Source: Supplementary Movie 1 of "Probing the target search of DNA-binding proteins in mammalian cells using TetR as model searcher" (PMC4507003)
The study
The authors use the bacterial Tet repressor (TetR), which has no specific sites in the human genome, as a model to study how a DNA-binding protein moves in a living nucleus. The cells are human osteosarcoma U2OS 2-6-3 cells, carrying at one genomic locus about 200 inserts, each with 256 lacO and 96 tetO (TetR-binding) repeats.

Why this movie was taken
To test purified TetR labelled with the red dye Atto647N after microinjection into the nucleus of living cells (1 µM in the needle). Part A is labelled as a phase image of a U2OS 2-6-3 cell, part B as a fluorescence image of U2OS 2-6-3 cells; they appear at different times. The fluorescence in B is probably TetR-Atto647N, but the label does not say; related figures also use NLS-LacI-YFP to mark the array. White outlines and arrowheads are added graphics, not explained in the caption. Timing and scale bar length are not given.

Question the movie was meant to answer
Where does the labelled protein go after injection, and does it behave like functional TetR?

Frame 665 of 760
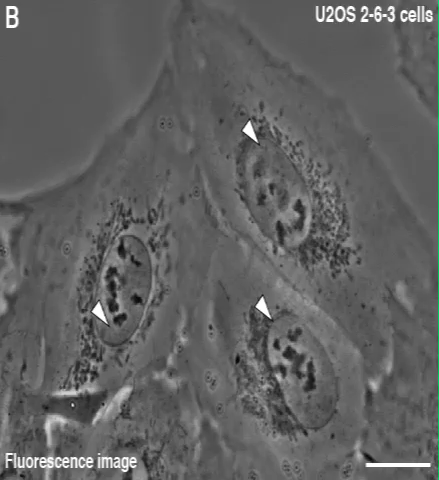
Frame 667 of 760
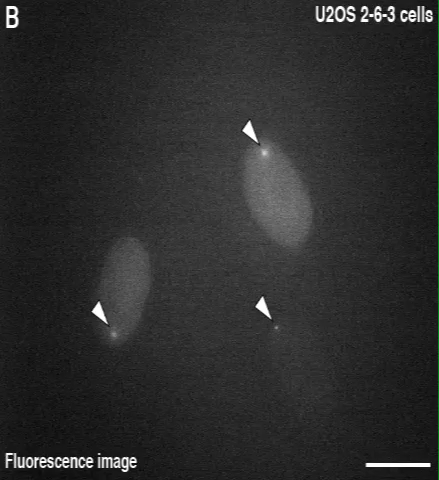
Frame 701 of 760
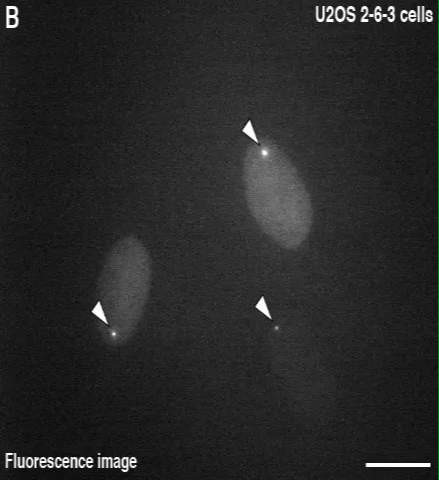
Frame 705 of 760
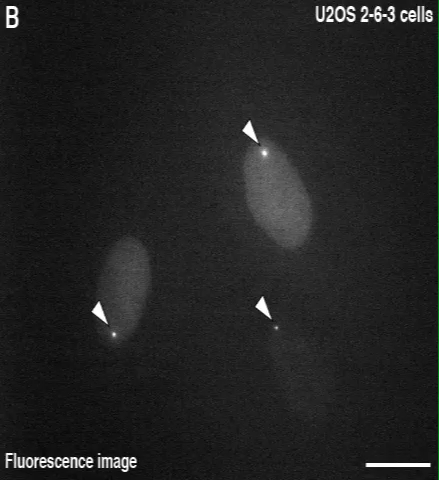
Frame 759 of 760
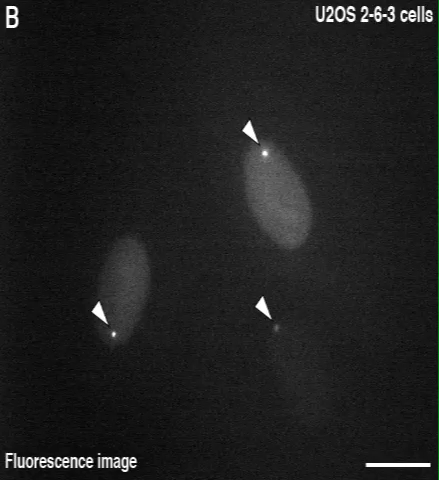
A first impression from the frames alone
A free TetR pool persists beside an array that is probably far from full. Seen: the third nucleus keeps a faint diffuse signal over its whole area as well as a focus, and that focus is weaker than its neighbours' after refocusing. In all three nuclei the diffuse pool covers a far larger area than the small focus, so most of the dye signal is probably not at the array. Established: about 200 inserts with 96 tetO repeats give roughly 19,000 repeats, and TetR binds tetO tightly. Inference: if many sites are open, a small dose of fully active TetR should be captured almost completely. A persistent pool would then mean that some labelled protein or free dye cannot bind, that many tetO sites are closed or blocked, or that ordinary DNA holds much of the TetR. This is the reverse side of the notes' capture argument. It bears directly on whether the labelled protein is fully functional. Haze, nuclear autofluorescence and focal height could still account for part of the weak pool.

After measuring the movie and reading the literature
Most injected repressor stays off its target array
In all four injected nuclei of this movie only about 2-5% of the displayed dye sits on the DNA array that should bind it; modest affinity and slow binding measured in the same paper explain much of this, so it is not evidence that the labelled protein is faulty.

Does an array of thousands of tetO sites mop up injected TetR? The movie cannot give occupancies: it has no calibration, time stamps, z-stacks or dose series. Within those limits, most dye stays off the array in 4 of 4 injected nuclei. The focus holds about 2% of the displayed dye in three nuclei and 4-5% in the faintest. Assumed display gammas of 0.6-2.2 move this to 1.4-9.7% without changing the order within part B. The faint pool is real: 6.5-6.9 grey levels against -0.6 to 0.26 in empty areas. One cropped, probably uninjected nucleus shows none.

The faintest nucleus has the largest array share of the three, though its focus is only 23-41% as bright as its neighbours'. Its array is thus probably not full, if the arrays are equal. For the other two nothing can be said. The dimmer peak 'after refocusing' is mostly height: this focus blurs when the others sharpen, and its integrated intensity does not fall.

The step from pool to faulty protein does not follow. It assumes near-complete capture of a small dose. The authors' plasmon data give a Kd near 300 nM, while all the sites amount to about 64 nM, so an open array would hold about 18%. Their in-cell rates allow tighter binding but take minutes, and imaging starts about a minute after injection. The supplement reports no free dye, a gel shift in excess tetO and normal binding rates. The same reagent reaches about 13% in one cell of Movie 2.

Against this account, the rates with all sites open predict 13-29% at one minute, so a shortfall of about 1.3-8-fold is unexplained. Closed sites, a minor inactive fraction, video processing or timing could fill it; none was tested.

The nearest paper opened, on LacI in yeast, already shows a large free repressor pool beside an unsaturated array, calibrated and plotted. What remains new is small: an uncalibrated instance with injected TetR, and a tension with the statement that one TetR needs about 35 days to bind the array. Capture of even 2% in about a minute is some three orders of magnitude faster, which suggests a per-site rate (inference). The paper's single-molecule trace, with one stable association in about 15 minutes, speaks against rapid capture. A timed, calibrated dose series would decide.

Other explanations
1. Many tetO sites closed or blocked: about 35% as a contributor. For: the residual shortfall; the paper proposes competition with nucleosomes and other proteins; with SPR affinity about 20% open sites would give 4%. Against: VP16 decondensation left ka unchanged in most cells; in yeast, accessibility had only a mild effect on LacI.
2. Labelled protein that cannot bind: at most 15% as main cause. Against: gel shift with excess tetO; SPR rates like unlabelled TetR; Movie 2A reaches about 13%. Not excluded as a minor fraction, because free and bound gel bands run close together.
3. Free dye: about 3%; none by HPLC.
4. Haze or nuclear autofluorescence as whole explanation: about 7%. The local ring removes haze and empty controls are near zero. One cropped probable uninjected nucleus shows no signal, too little to exclude it. Haze has a stated cause, needle leakage.
5. Focal height: explains the drop in peak brightness, not the pool.
6. Nonspecific DNA as main store: about 10%; it holds only 20-25%.

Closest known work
PMC6765135 (opened as passages): GFP-LacI on lacO arrays in yeast; dot against free background gives an apparent Kd of about 0.6 micromolar versus about 10 pM in vitro. Same: a tight-binding bacterial repressor leaves a large free pool beside an unsaturated array. Differs: LacI, yeast, expressed protein, calibrated and plotted. What is left here is only an uncalibrated instance with injected TetR in 4 human nuclei, and the possible tension with the source paper's 35-day figure.
PMC4507003 (source, opened): its kinetics predict a remaining pool.
PMC3950707 (not opened; abstract): nucleosomes speed factor dissociation in vitro.

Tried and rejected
Saturation curve across the three nuclei: fit runs to infinity, no ceiling. Loading over time: apparent early rises are focus changes; integrated focus 1 is flat at about 6,000-6,500 in settled frames. A rise in integrated focus 3 (about 1,480 to 1,730) could be slow loading but coincides with a focus change, so it is not claimed. Bleaching: pools do not fall appreciably. Dox mass balance in Movie 2A: nuclear mean rises about 0.6 against about 1.2 expected while the far background jumps from 4.3 to about 9, so not usable. Uninjected-nucleus control: only one cropped candidate. Display gamma 0.6-2.2: shares change from 1.4% to 9.7% but the order does not.

